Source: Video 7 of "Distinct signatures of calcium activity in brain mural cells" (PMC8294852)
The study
The authors use two-photon microscopy to image calcium in mural cells (smooth muscle cells and pericytes) on blood vessels of the adult mouse somatosensory cortex, in anaesthetised or awake mice and in acute brain slices. They compare cell types along the vascular tree.

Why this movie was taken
It shows mural cells at a precapillary branch; no drug or stimulus is mentioned. Pdgfrb-CreERT2 x Rosa26-LSL-GCaMP6s mice express the calcium sensor GCaMP6s (brighter when calcium rises) in mural cells and, sparsely, in some astrocytes. Texas Red Dextran (70 kDa) labels blood plasma, so it shows the vessel lumen. Panels, left to right: Merge (GCaMP6s green, Texas Red red), TxRed alone, GCaMP6s alone. Recorded at 11.84 Hz, played at 45 fps; the printed clock runs 00:00 to 01:28, read as min:s. Scale bar 10 µm. The caption does not say whether this is in vivo (likely) or whether the mouse was awake or anaesthetised.

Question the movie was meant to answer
How do mural cell calcium and the vessel lumen behave over time at a precapillary branch, and do they differ between places along it?

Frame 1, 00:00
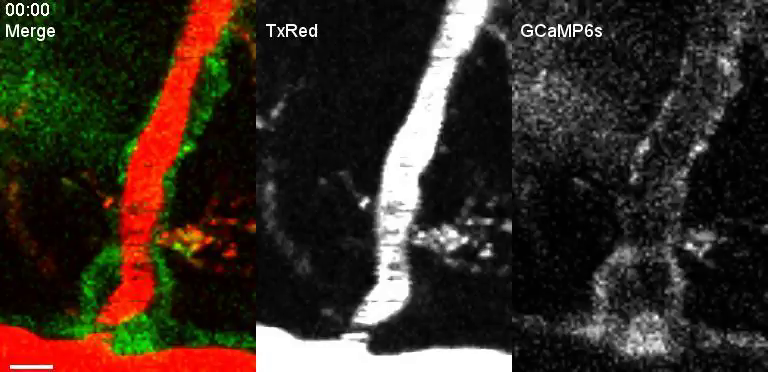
A precapillary branch leaves a larger parent vessel, probably an arteriole, and carries blood toward the capillary bed. Mural cells wrap its wall: smooth muscle on the arteriole and, in other cortical work, contractile ensheathing pericytes on the first branches, sometimes with a sphincter at the origin. Calcium entry and store release in these cells activate myosin through calmodulin and myosin light chain kinase, so a rise should tighten the wall and a fall should let blood pressure widen it. Because resistance climbs steeply as radius falls, a small change at the branch mouth could govern flow downstream. With no stimulus mentioned, the movie tests whether spontaneous calcium changes accompany lumen changes, and whether the mouth differs from the tube beyond it.

At the start the branch is open and perfused: Texas Red plasma fills it, broken by dark streaks that are probably passing red blood cells. The lumen pinches to a thin neck at the parent vessel. GCaMP6s lines both walls and is brightest in a mural cell mass at this junction, where the labelled wall also stands well outside the lumen. This may mean higher calcium there, or simply more sensor or thicker cytoplasm; only changes over time can tell. The diffuse signal beside the branch may be an astrocyte.

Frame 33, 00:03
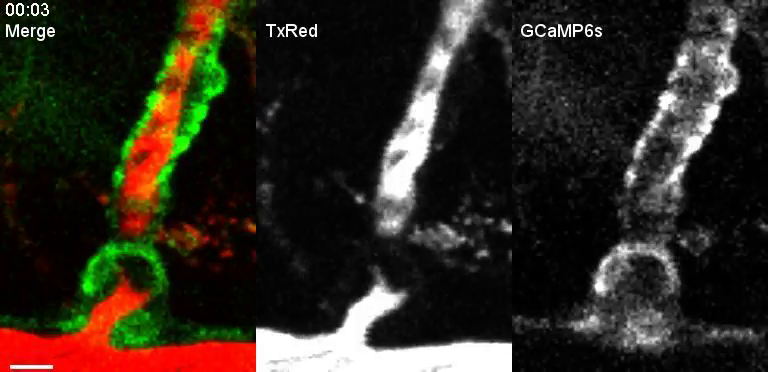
The mural cells raise their calcium and start to narrow an open branch, and then a blood cell, or several packed together, probably blocks it abruptly. The arch lumen first widens from about 8 to 10.5 µm. GCaMP6s then brightens, from just after 1 s, in the arched cell just beyond the mouth and in patches further along the branch, and spreads through the wall between. The lumen stays wide until about 2 s and narrows gradually to about 7.5 µm, nearly two seconds behind the calcium. This lag fits the time myosin light chain phosphorylation needs to build force.

Just before 4 s plasma vanishes from the arch and the passage beyond it, although it crossed freely a quarter of a second earlier. Myosin is unlikely to close so wide a lumen that fast, so a large unlabelled cell or a pack of red cells is more likely. The red-cell streaks give way to rounded dark shapes in the tube beyond, so flow there has slowed sharply or stopped. The parent vessel stays filled, which argues against simple focus drift.

The junction mass also brightens, about twofold after 1 s, so its calcium probably rises with the rest.

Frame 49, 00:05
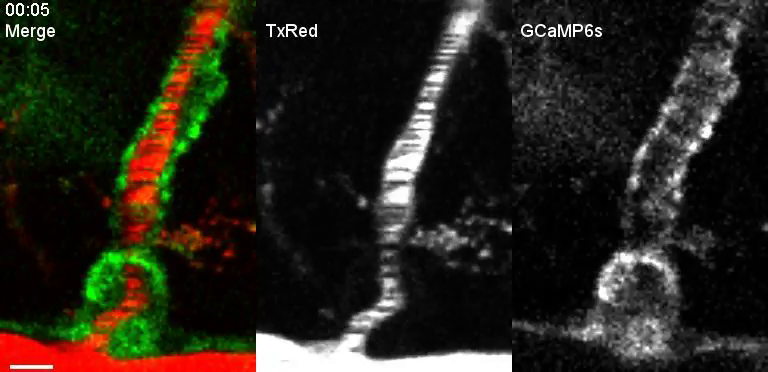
Blood flow through the arch stops and restarts in moments, probably as blood cells lodge there and are pushed through, while the mural cells go on tightening beneath. Plasma crosses the arch again within a quarter of a second, flows until nearly 5 s, is lost once more and returns by 5.2 s, so each stop lasts less than half a second. Reopening brings back the fine red-cell streaks, while each stop leaves broad dark shapes in the tube. Mural cell force should not reverse that fast, and GCaMP6s hardly differs between blocked and open moments. In other work leukocytes plug brain capillaries (PMC8962364); a leukocyte or a pack of red cells could do so here, since neither is labelled.

Contraction itself is steady and clear: the open arch lumen falls from about 7.5 to 5 µm and the farther tube from about 6.5 to below 5 µm. The parent lumen's edge draws back from the branch by some 2 µm, so the parent may be constricting as well. GCaMP6s peaks near 5 s and then dims along the tube but stays bright at the arch, so calcium appears to be falling unevenly, perhaps ahead of relaxation.

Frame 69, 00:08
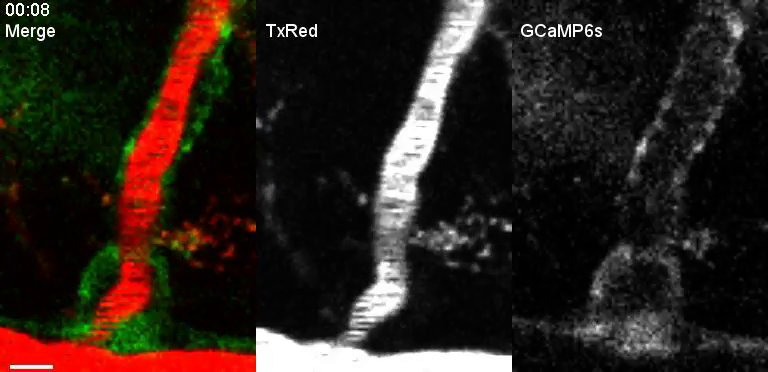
The mural cells carry the constriction to full closure, then relax as their calcium falls, and the branch reopens wider than before. At first plasma crosses the narrow arch in coarse segments, suggesting slow flow, then disappears from mouth and arch for nearly a second, from about 6.9 to 7.7 s. Plasma in the tube beyond stays nearly still and tapers to a point at the arch. A lodged cell would more likely leave a blunt end and clear quickly, so the narrowed wall has probably closed on itself, unlike the momentary stops before it. The parent lumen's edge stays drawn back by about 4 µm, so a constricted parent may also feed less pressure into the branch.

GCaMP6s dims in the arch and tube during the closure, before plasma refills the arch. A blunt dark gap remains just beyond, probably packed cells being pushed on. By just after 8 s fine streaks fill the whole branch, and the arch lumen has widened most. This order fits falling calcium letting myosin phosphatase lower tone, until pressure forces the lumen open. The junction mass stays bright through the closure and dims only afterwards, so it follows the constricted state, with a delay.

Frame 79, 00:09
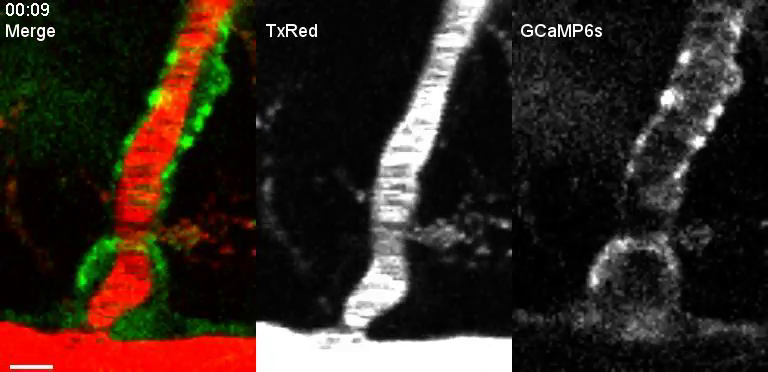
The mural cells begin a second calcium rise within about a second of the branch reopening, while blood still flows freely. GCaMP6s first brightens in spots on both tube walls, then strongly in the arch cell, and ends as a chain of bright patches along the tube, perhaps separate cell processes or local calcium entry sites. The lumen has not yet narrowed, and fine red-cell streaks persist.

As in the first cycle, calcium rises just after the lumen has widened, so constriction may follow. Refilling may itself have triggered the rise: stretch can depolarise mural cells and open voltage-gated calcium channels, on which ensheathing pericyte calcium signals partly depend in brain slices (PMC10164186). A spontaneous oscillator would look similar.

The junction behaves differently. Its mass dims while the neck beside it widens, so its calcium may fall as it relaxes. The parent lumen's edge also moves more than 2 µm toward the branch, while spots in the neighbouring tissue shift far less, so the parent probably relaxes too, and tissue movement explains little of it.

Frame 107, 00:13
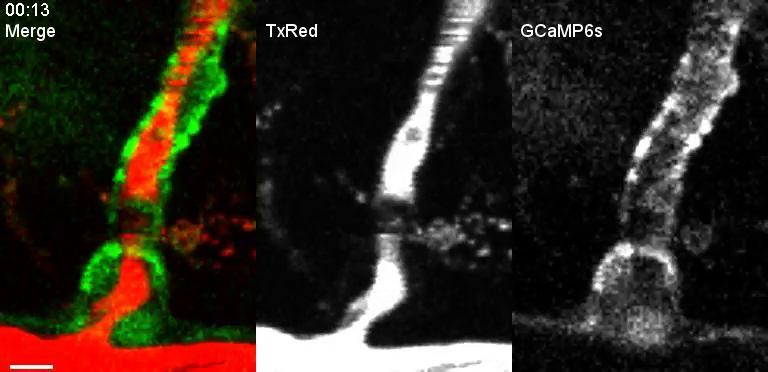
The second calcium rise is followed by constriction, and flow through the near part of the branch halts abruptly at the end. GCaMP6s brightens and joins into nearly continuous lines along both tube walls while fine red-cell streaks still show flow. The lumen in the tube and arch then narrows gradually, clearly by about 11 to 12 s, roughly two seconds after calcium began rising. This repeated order strengthens the case that calcium drives myosin contraction here.

The halt itself is sudden. At 13 s the streaks have gone from the arch and near tube, plasma stands still around a rounded cell, and a dark gap fills the stretch just beyond the arch. The gap's end toward the tube is blunt and the labelled walls stay apart, so a large cell or packed blood cells probably plug the passage, rather than the wall closing fully. A similar blunt gap, about 9 µm long, crossed the farther tube near 12 s and was gone a quarter of a second later, so such plugs can pass quickly.

The junction mass brightens again as the arch lumen narrows, while the parent lumen's edge has barely begun to retreat.

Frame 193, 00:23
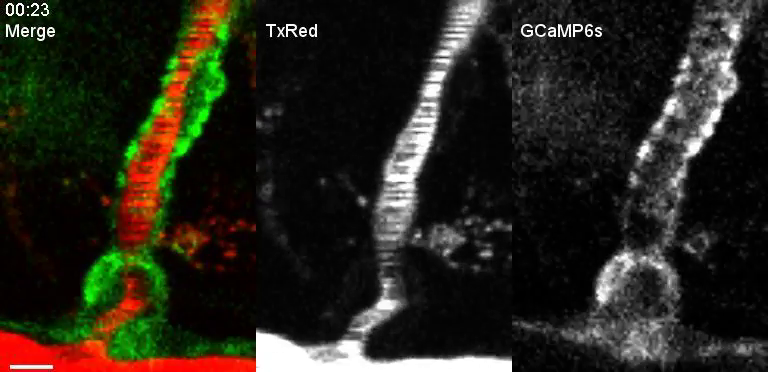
The arch cell runs through another relaxation and contraction, and red cells keep passing when the lumen narrows. Red-cell streaks fill the tube again within about a quarter of a second, so the plug at 13 s was only momentary. By 18 s GCaMP6s is at its dimmest in the arch, and its lumen reaches its widest, about 11 µm, shortly after. The arch brightens again by 20 s while still wide, then its lumen narrows through 21 to 23 s, to about 4 µm, and labelled wall thickens inward. This third calcium-before-narrowing sequence fits the delay in building myosin force.

The tube walls stay patchily bright at 18 s and their lumen changes less, so the arch seems to cycle partly on its own, like a sphincter.

At 23 s the arch is narrower than when it was plugged at 13 s, yet fine streaks run through it. Constriction alone therefore did not cause that stop; a lodged cell or cells probably did. Short dark gaps pass the tube near 20 s and the mouth near 21 s without lasting effect, again probably cells in transit.

The junction mass dims and brightens with the arch. The parent lumen's edge advances, then retreats by about 4 µm, while neighbouring labelled spots barely move, favouring shared vasomotion over tissue shift.

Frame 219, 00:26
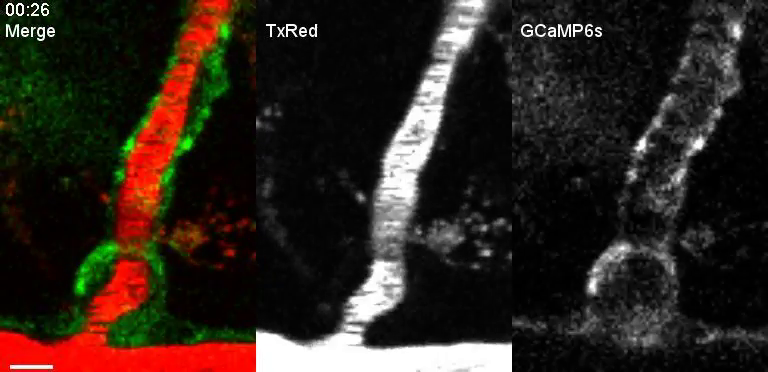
The arch cell holds its constriction for about two more seconds, then relaxes, and flow through the branch slows and recovers with it. From 24 to 25 s plasma crosses the arch only as faint, broken segments. Red-cell marks in the tube turn from fine streaks into coarse, slanted bands, which in a scanned image indicates slower cells. Their positions keep changing and no static plug appears, so here the narrowed arch probably acts as a graded resistance. It also supports lodged cells, rather than constriction alone, as the cause of the 13 s stop.

GCaMP6s dims along the tube from 24 s, but stays bright in the arch and junction mass until about 26 s. It then starts to fall there as the lumen widens, and by the end of the 26th second the arch is about 8 µm wide with fine streaks throughout. The tube widens less. Calcium thus probably falls unevenly, with the arch, the main resistance, holding tone longest. The parent lumen's edge advances again with this relaxation, as in the previous cycle.

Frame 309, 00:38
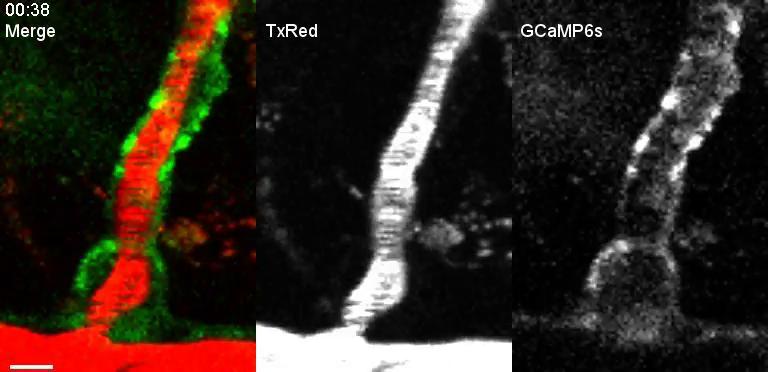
The branch goes through a milder cycle, and its arch and tube fall out of step. The tube tightens first, though only slightly: by 28 to 29 s bright GCaMP6s patches line both walls, and the lumen further along slims from about 7 to 6.3 µm while the arch stays wide, near 10.5 µm, through 30 s. Signal then rises in the arch from about 31 s and in the junction mass, and the arch narrows to about 6.5 µm by 35 s, its half-way point nearly two seconds behind the calcium. It is back to about 10 µm by 38 s with its own GCaMP6s dimmer. The tube keeps bright patches and stays slender.

The two segments probably have separate calcium rhythms, loosely coupled through gap junctions or pressure. The arch therefore does not always hold tone longest, as I suggested from the last relaxation. Fine red-cell streaks appear nearly throughout, so this smaller constriction probably adjusts resistance without stopping flow. Two momentary blunt gaps just beyond the arch, near 32 and 35 s, are better read as cells passing the narrow passage: the first comes while the arch is still about 10 µm wide.

The parent lumen's edge retreats by about 4 µm as the arch narrows and returns as it opens, which again favours shared vasomotion.

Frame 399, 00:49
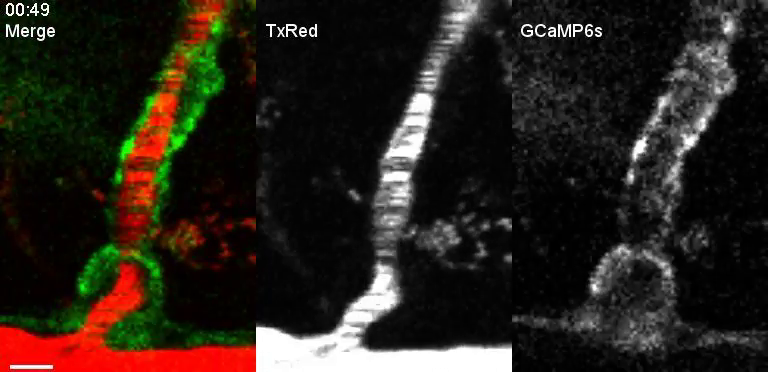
The arch cell relaxes and then begins another constriction, and red cells keep passing almost throughout. GCaMP6s in the arch and junction mass is dimmest at about 42 to 44 s, and by 43 s the arch lumen is at its widest for this interval. Signal returns to the arch's crown at 45 s while the lumen is still wide. The arch and the short passage just beyond it then narrow through 47 to 49 s as the junction mass brightens. Calcium thus seems to lead force again, although the rise is modest.

The tube keeps its own pattern: its walls stay patchily bright while the arch is dim, and its farther lumen holds near 6 µm throughout, supporting separate control of the two segments. Blunt dark gaps cross the tube near 39 and 40 s, and the arch near 46 s, each for a moment and while the lumen there is not tightening, so probably they are large or clustered cells in transit. By 49 s coarser red-cell bands occupy the tube, possibly slower flow or denser packing.

The parent lumen's edge advances with the relaxation and retreats with the constriction while nearby spots stay put, adding to the support for shared vasomotion.

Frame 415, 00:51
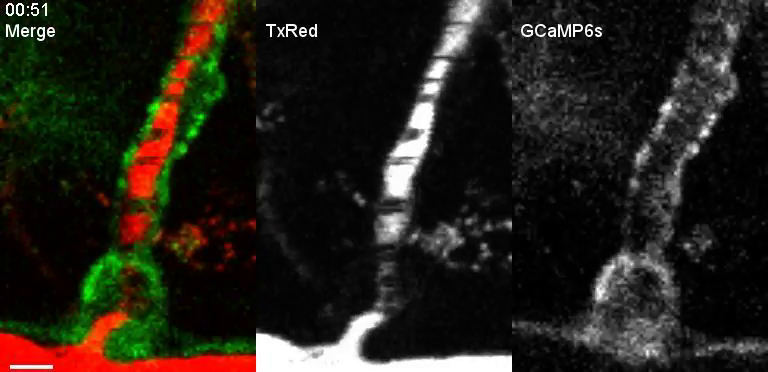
The arch cell's constriction deepens and throttles the branch, extending the contraction that began around 47 s. GCaMP6s stays bright around the arch's crown through about 50 s, while plasma inside thins from a solid column to a faint, broken one by 51 s. The crown then looks slightly dimmer though the lumen is at its narrowest, as expected if myosin force lags calcium and outlasts its peak.

Fewer red cells seem to get through. Streaks in the tube change from fine and dense to coarse, slanted bands, then to a few lines separated by broad plasma stretches, and the mouth holds smooth plasma nearly free of streaks. Flow has probably slowed, with plasma passing more easily than cells; a stall starting at the arch is also possible.

Bright beads along the tube walls fade after 50 s without comparable narrowing there, so the arch remains the main resistance. The parent lumen's edge retreats further, again consistent with shared vasomotion.

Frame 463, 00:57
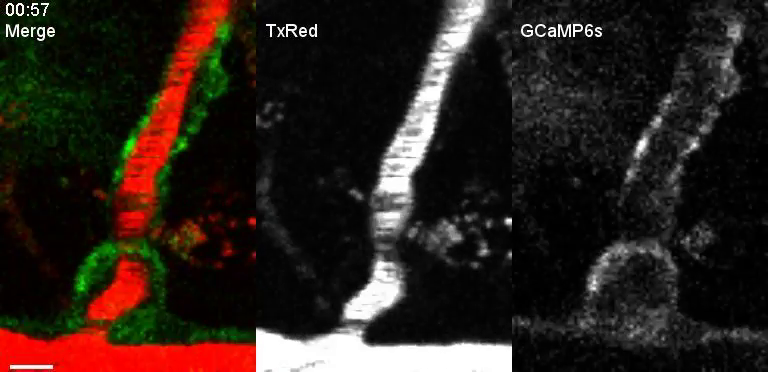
The arch cell holds its tightest constriction for about five more seconds, then lets go within roughly one. From 52 to 56 s plasma crosses the arch only as a thin, broken thread, yet the coarse red-cell bands in the mouth and tube keep changing. The branch was therefore throttled, not stalled as I had allowed.

GCaMP6s around the arch dims steadily from 51 to 54 s although the lumen stays shut, flares again at about 55 s, and falls once more as the arch opens. Force thus outlasts the first calcium peak, as slow dephosphorylation of myosin would allow, and the second, smaller rise may prolong it. The parent lumen's edge is held far back for the whole of this phase, so low pressure from a constricted parent could also help keep the arch shut. By 57 s the arch and junction mass are clearly dimmer, the arch lumen is about 9 µm wide and fine streaks mark faster flow.

Relaxation is uneven. A short neck at the arch's crown, where labelled wall persists, stays narrow. The tube was dim for most of this time, yet it widens only as the arch opens, so its calcium follows lumen size loosely. The parent lumen's edge advances as the arch opens, as in several earlier cycles.

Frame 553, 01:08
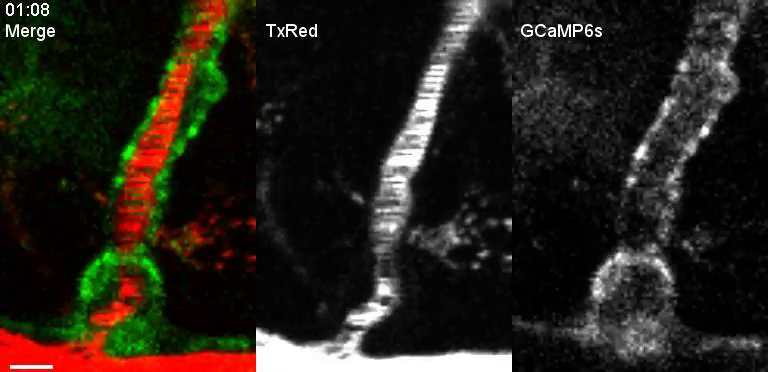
The tube's mural cells lead this time, and the arch follows some seconds later. GCaMP6s brightens strongly along both tube walls by 59 s, and the farther tube slims from about 7 to 5 µm by 60 s, again nearly two seconds behind, while the arch is still wide.

At 61 s plasma stands smooth and streak-free from the parent vessel through the arch, then ends bluntly at a dark gap about 12 µm long between the bright, still separate tube walls. A leukocyte or packed red cells have probably lodged there as the tube tightened. Streaks are back a quarter of a second later, and another brief gap passes the arch before 62 s, so these are momentary plugs rather than a lasting stall. They show that cells can catch in either segment.

By 63 s the arch has narrowed to under 6 µm and its GCaMP6s is brighter, but coarse red-cell bands still pass. Both segments dim by 64 s and look wider by 65 to 66 s, as tube signal rises again. By 68 s both have narrowed, the junction mass is bright, and one more blunt gap crosses the tube for a moment.

The parent lumen's edge retreats with both arch constrictions and advances between them, again favouring shared vasomotion.

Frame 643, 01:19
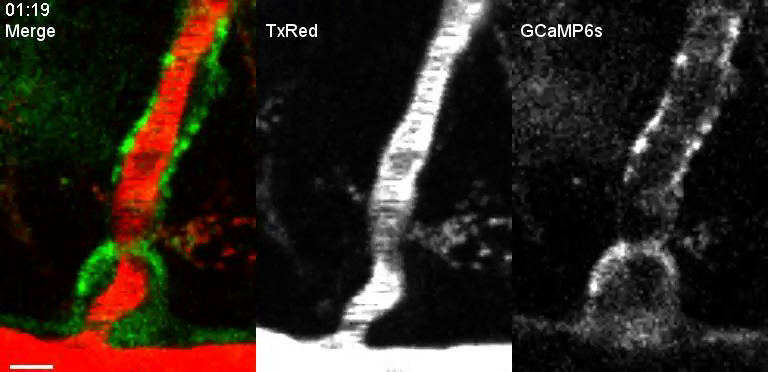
The branch runs through two deep, similar cycles about eight seconds apart, with arch and tube now largely in step. The arch closes fully from about 69 to 70.5 s. In the second cycle, GCaMP6s returns to the arch's crown while the lumen is wide at 72 s, then brightens along both segments by 74 s as the arch narrows and red-cell streaks coarsen. The lumen is down to a faint thread by 75 s, and flow stops altogether from nearly 77 to 78 s. The crown's signal stays fairly bright until about 77 s, then drops steeply as the lumen reopens, much as it did at 70 s. Calcium here probably sustains the closure, and its fall allows release.

At both closures the tube holds smooth plasma without visible red cells and tapers to a point. The arch has probably squeezed too tight for cells, rather than being plugged by them. The tube stays slim from 75 to 78 s while its own calcium is low, perhaps from residual force or lost pressure beyond the arch.

Between the closures the parent lumen's edge stays drawn back although the arch opens to about 8 µm, so the two can part; it advances only after 78 s.

By 79 s the arch is open, fine streaks return, and GCaMP6s is already rising in both segments, within about a second of reopening, as after the first closure. Refilling could trigger this through stretch, but an internal oscillator remains equally possible.

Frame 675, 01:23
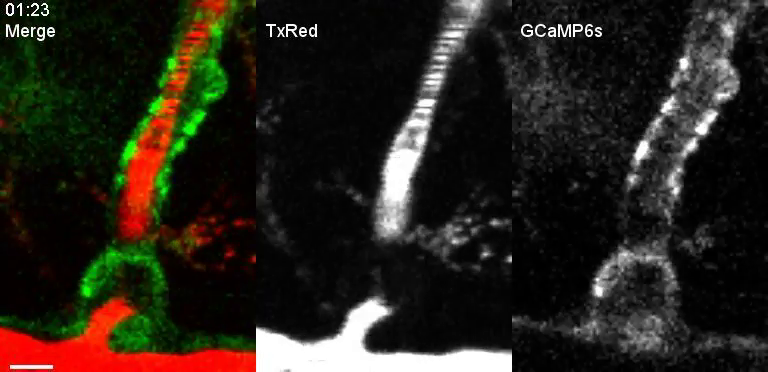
The mural cells turn the calcium rise that began at 79 s into constriction, and the branch then stops abruptly at the arch. GCaMP6s joins into bright beads along both tube walls by 80 to 81 s, and the farther tube slims steadily from about 81 s, again some two seconds behind calcium. The arch signal stays bright, but its lumen narrows only modestly, and red-cell streaks still cross it at 83 s.

About half a second later plasma is lost from the arch, leaving blunt ends on both sides and walls that stay apart. Unlike the tapered closures at 70 and 78 s, this is too sudden for myosin force alone, so packed blood cells have probably lodged in a partly tightened passage. Smooth plasma fills the near tube while cell stripes remain farther on, perhaps the last cells to pass before the block.

A rounded labelled bulge stands out on the farther tube, probably a pericyte body, while the lumen beneath it narrows.

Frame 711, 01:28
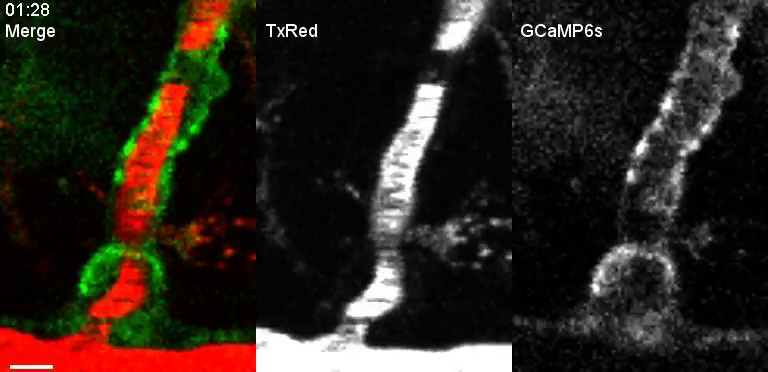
The mural cells ease their constriction over these last seconds, while blood cells probably keep catching and clearing in the branch. Red-cell streaks cross the arch again within about a quarter of a second, plasma disappears there once more late in the 85th second, and streaks return by 86 s, so each stop lasts less than half a second. GCaMP6s around the arch barely differs between these moments, and the labelled walls stay apart, so lodged or passing cells remain the best explanation for the stops.

Underneath, tone falls slowly: the junction mass and parts of the tube wall dim after the second stop, the arch lumen widens from about 5.6 to 7.4 µm and the farther tube from about 5 to 6 µm by 88 s, and the parent lumen's edge advances with them. The arch crown stays bright, so calcium again does not map simply onto diameter.

At 88 s a blunt dark gap appears beside the probable pericyte body, despite an open arch. It may be a new plug or a passing cluster; the movie ends too soon to tell. Overall, mural calcium seems to set tone partly separately in arch and tube, while blood cells add momentary stops, in tightened and in open stretches alike.

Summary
Mural cells around a precapillary branch set its resistance: calcium activates myosin, which tightens the wall, and pressure widens the lumen when calcium falls. With no stimulus mentioned, the arch cell near the mouth and the tube beyond cycled repeatedly. GCaMP6s rose from about 1 s, the arch narrowed from about 10.5 to 5 µm by 6 s and closed at about 7 s. As signal dimmed, the branch reopened by 8 s. Calcium rose again at 9 s, with narrowing by 11 to 12 s. Arch constrictions reached their tightest near 24 to 26 and 35 s, and a throttling one lasted from 51 to 56 s. The tube led at 59 s. Deep arch closures at 70 and 77 to 78 s came about eight seconds apart, and tone eased by 88 s. The parent lumen's edge drew back by up to 4 to 5 µm with most arch constrictions, so the parent probably joins the rhythm. Separately, flow broke off for less than half a second many times (4, 5, 13, 61, 83 and 85 s among them), probably as blood cells caught and cleared.

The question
The movie answers partly. Calcium and lumen are linked: narrowing usually follows a calcium rise by about two seconds, sometimes over three (2 to 4, 10 to 12, 19 to 23, 72 to 74 and 80 to 81 s), and release usually comes with a steep fall in calcium (8, 70 and 78 s). Places differ: the arch has the largest lumen swings and sometimes cycles alone (18 to 23 s), while the tube stays patchily bright and tightens first at 28 and 59 s. The junction mass mostly follows the arch, slightly late. Calcium does not map simply onto diameter: at 9 s both segments are bright and still wide, and from 52 to 54 s the arch dims while shut. One branch, without manipulation, cannot prove cause, and low pressure from a constricted parent could deepen the closures.

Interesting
Two kinds of stop can be told apart. Tapered closures last about a second and follow calcium; blunt gaps, often around 10 µm long between separated walls, come and go within half a second and also appear where the lumen is open (32 and 39 s). I am fairly confident that the second kind is blood cells, but not about cell type; leukocytes are known to plug brain capillaries (PMC8962364). Labelled red and white cells would show what lodges.

Calcium returns within about a second of reopening after each full closure (9, 71 to 72 and 79 s). Stretch on refilling could trigger it, or an internal oscillator could run regardless. I cannot separate these. Pressure steps in an isolated, cannulated branch, with and without blockers of stretch-activated or voltage-gated calcium channels, would help; ensheathing pericyte calcium signals partly depend on the latter in slices (PMC10164186).

The tube's calcium signal forms beads that light up at the same places through much of the movie. They may be fixed calcium entry sites, or merely thick processes seen edge-on. I favour neither strongly. A calcium-insensitive membrane label imaged alongside GCaMP6s would correct for thickness, and channel staining afterwards could test for entry sites.

